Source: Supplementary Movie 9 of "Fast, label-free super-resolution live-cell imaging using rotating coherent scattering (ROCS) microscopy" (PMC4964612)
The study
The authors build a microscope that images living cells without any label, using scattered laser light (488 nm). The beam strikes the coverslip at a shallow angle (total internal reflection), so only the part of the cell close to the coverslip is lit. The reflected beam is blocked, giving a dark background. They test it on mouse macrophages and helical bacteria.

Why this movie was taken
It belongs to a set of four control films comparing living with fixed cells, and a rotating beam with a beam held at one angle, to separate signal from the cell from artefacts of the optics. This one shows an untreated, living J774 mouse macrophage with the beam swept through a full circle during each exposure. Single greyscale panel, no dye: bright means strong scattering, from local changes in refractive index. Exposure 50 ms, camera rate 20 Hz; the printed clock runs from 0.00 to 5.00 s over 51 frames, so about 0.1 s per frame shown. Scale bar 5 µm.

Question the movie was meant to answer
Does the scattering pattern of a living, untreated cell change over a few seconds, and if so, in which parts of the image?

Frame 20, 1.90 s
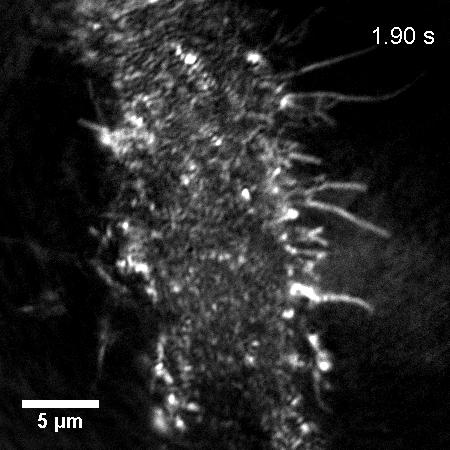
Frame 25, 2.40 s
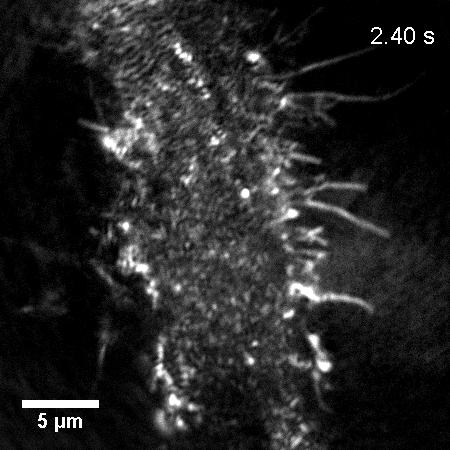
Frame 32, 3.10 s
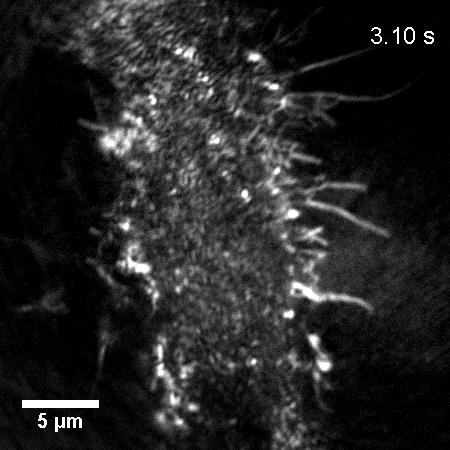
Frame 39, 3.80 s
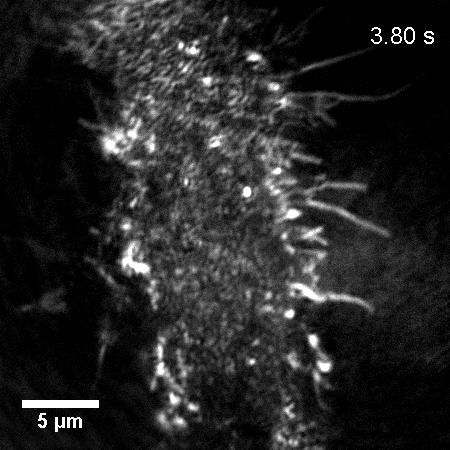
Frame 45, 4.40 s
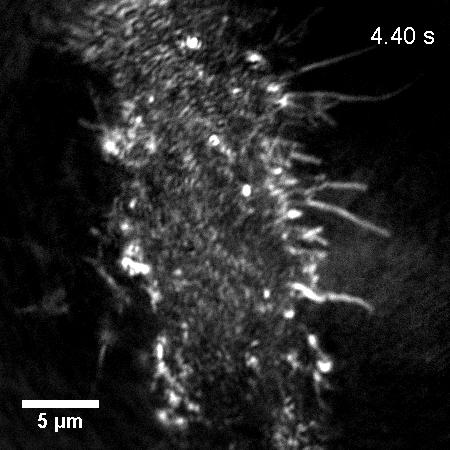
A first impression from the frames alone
Spike root uncouples from a stationary shaft and does not recover. In the frames, the bright root moves about 0.3-0.4 µm inward between about 1.9 and 2.1 s (notes' measurement) and stays inward to 5.0 s. The shaft keeps its position but dims where it meets the cell. Most other changes in this cell reverse within a second or so, while this one is a fast step that lasts. Inference: a cortical linkage at the base of a glass-anchored protrusion may slip or break, an early step in turning a filopodium into a retraction fibre. A vesicle sliding along the edge, or the neck lifting out of the evanescent field, would look similar.

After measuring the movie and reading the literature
Bright spike root shifts; spike still looks joined
In one living macrophage, the bright patch at the base of one surface-hugging spike shifted once by about 0.4 µm in roughly 0.3 s, at least as much sideways as inward, and stayed there, while the spike kept its place with no visible gap to the cell, so ordinary remodelling of the cell edge explains it better than a broken attachment.

This is one event at one spike in one cell, and its cause is untested: no actin label, height signal, drug or longer recording exists for it.

On the flank opposite the long processes, a thin spike lies on the glass and joins the cell through a very bright root. The first reader saw the root step inward at about 2 s and stay, beside an unmoved, dimming shaft, and suggested that a link at the base had slipped or broken.

The step is real. The root is steady for 1.8 s, moves in frames 19-22, then creeps; a step fits better than a drift. Its tip and the opposite processes do not move with it. Across 40 analysis settings the shift is 0.44 µm (0.29-0.51), with 0.28 µm inward and 0.34 µm sideways; sideways is larger in 36 of 40, by a little. So 'inward' is half of the story. The direction lies 13-22 degrees from the local edge.

The outer shaft stays in place and keeps its brightness. The inner shaft dims about threefold, gradually, over some two seconds. In 21 of 21 late frames no point along it falls below 0.91 of the outer shaft, while background is near zero, so no gap is visible. However, the final 0.4 µm or so blends with light from the cell in single frames, and a break hidden there cannot be excluded.

Whether material moved or one site faded while its neighbour brightened is unsettled. Transit frames favour a mixture, but saturation and weak synthetic controls prevent a firm choice.

The change is large for this cell's edge, third of 23 patches, but not unique. The single lasting step was not found again in the four movies opened. Movie 3 offers one related case, with reversible changes at the root of a dimming, nearly fixed shaft. Fixed-cell spots are nearly still, so living activity is the source.

The best reading, as inference, is ordinary remodelling of the cell edge that exposes a shaft lying in place, perhaps with thinning or lifting of the neck. The dimming that outlasts the step counts against remodelling alone. Link failure is not excluded, but nothing specific supports it.

The source paper uses this movie for interior speckle only and attributes peripheral fluctuations in other movies to actin cortex reorganisation. The nearest known work, PMC8975811, already describes static filopodia beside a fast cortex. What remains new is one small, unexplained event, so interest is low.

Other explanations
1. Neck lifts out of the evanescent field or thins: about 18% as main cause, plausible as a part. For: gradual inner dimming with a steady outer part. Against: root saturated area grows. No height channel.
2. One scatterer fades, a neighbour brightens, no transport: compatible with the lead reading and not separable from it. For: mixture fits in 2 of 2 transit frames. Against: joint two-site fit gave unphysical negative amplitudes, and synthetic controls discriminated weakly.
3. Vesicle sliding along the edge: about 8%. For: compact bright patch. Against: broadened transit frames.
4. Link at the base slips or breaks, onset of a retraction fibre: about 7%. For: fast, lasting, shaft fixed, inner shaft dims. Against: no gap, no recoil seen, no fibre formed within 5 s. Not excluded, because scattering does not show linkage and the last stretch is unresolved.
5. Drift, focus or optics: under 2%.

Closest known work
Nearest: PMC8975811 (opened, keyword passages): ROCS of J774 at 100 Hz, most adherent filopodia static while the cortex is much more dynamic; after latrunculin, signal decays along filopodia by backbone retraction up to 5 µm/s. Same: static shaft, fast cortex, signal loss along a shaft. Differs: drug-induced; no single root shift in an untreated cell.
PMC2910478 (opened, passages): filopodia moving laterally, knob-like myosin II at their bases, interconversion with retraction fibres. Differs: whole filopodia move, over minutes, fluorescence.
PMC7296148 (opened, passages): lateral drift of actin bundles with retrograde flow in fibroblasts. Differs: the bundle moves.
PMC4964612 (source): general cortex reorganisation.
What is left as new: only this one measured event, a lasting sub-second root shift beside a fixed shaft. Searches for base detachment or link failure gave no matching title; apart from PMC2910478 those hits were not opened.

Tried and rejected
Drift check: none relevant. Whole-cell change-point windows: target at 39th-57th percentile, but interior speckle dominates, so repeated on edge patches. Gaussian moving vs two-site fits: true fixed-width model won each synthetic case by only about 15%, and a free-width moving fit beat both, so weak. Spot tracker: may hop between speckles, rough comparison only. Apparent 100-200 nm sideways shift of the inner shaft: set aside, since the ridge peak stays within 1-2 px and the early centroid is pulled by the root flare. First version's claim that the ridge runs resolved all the way into the cell: narrowed after a check.

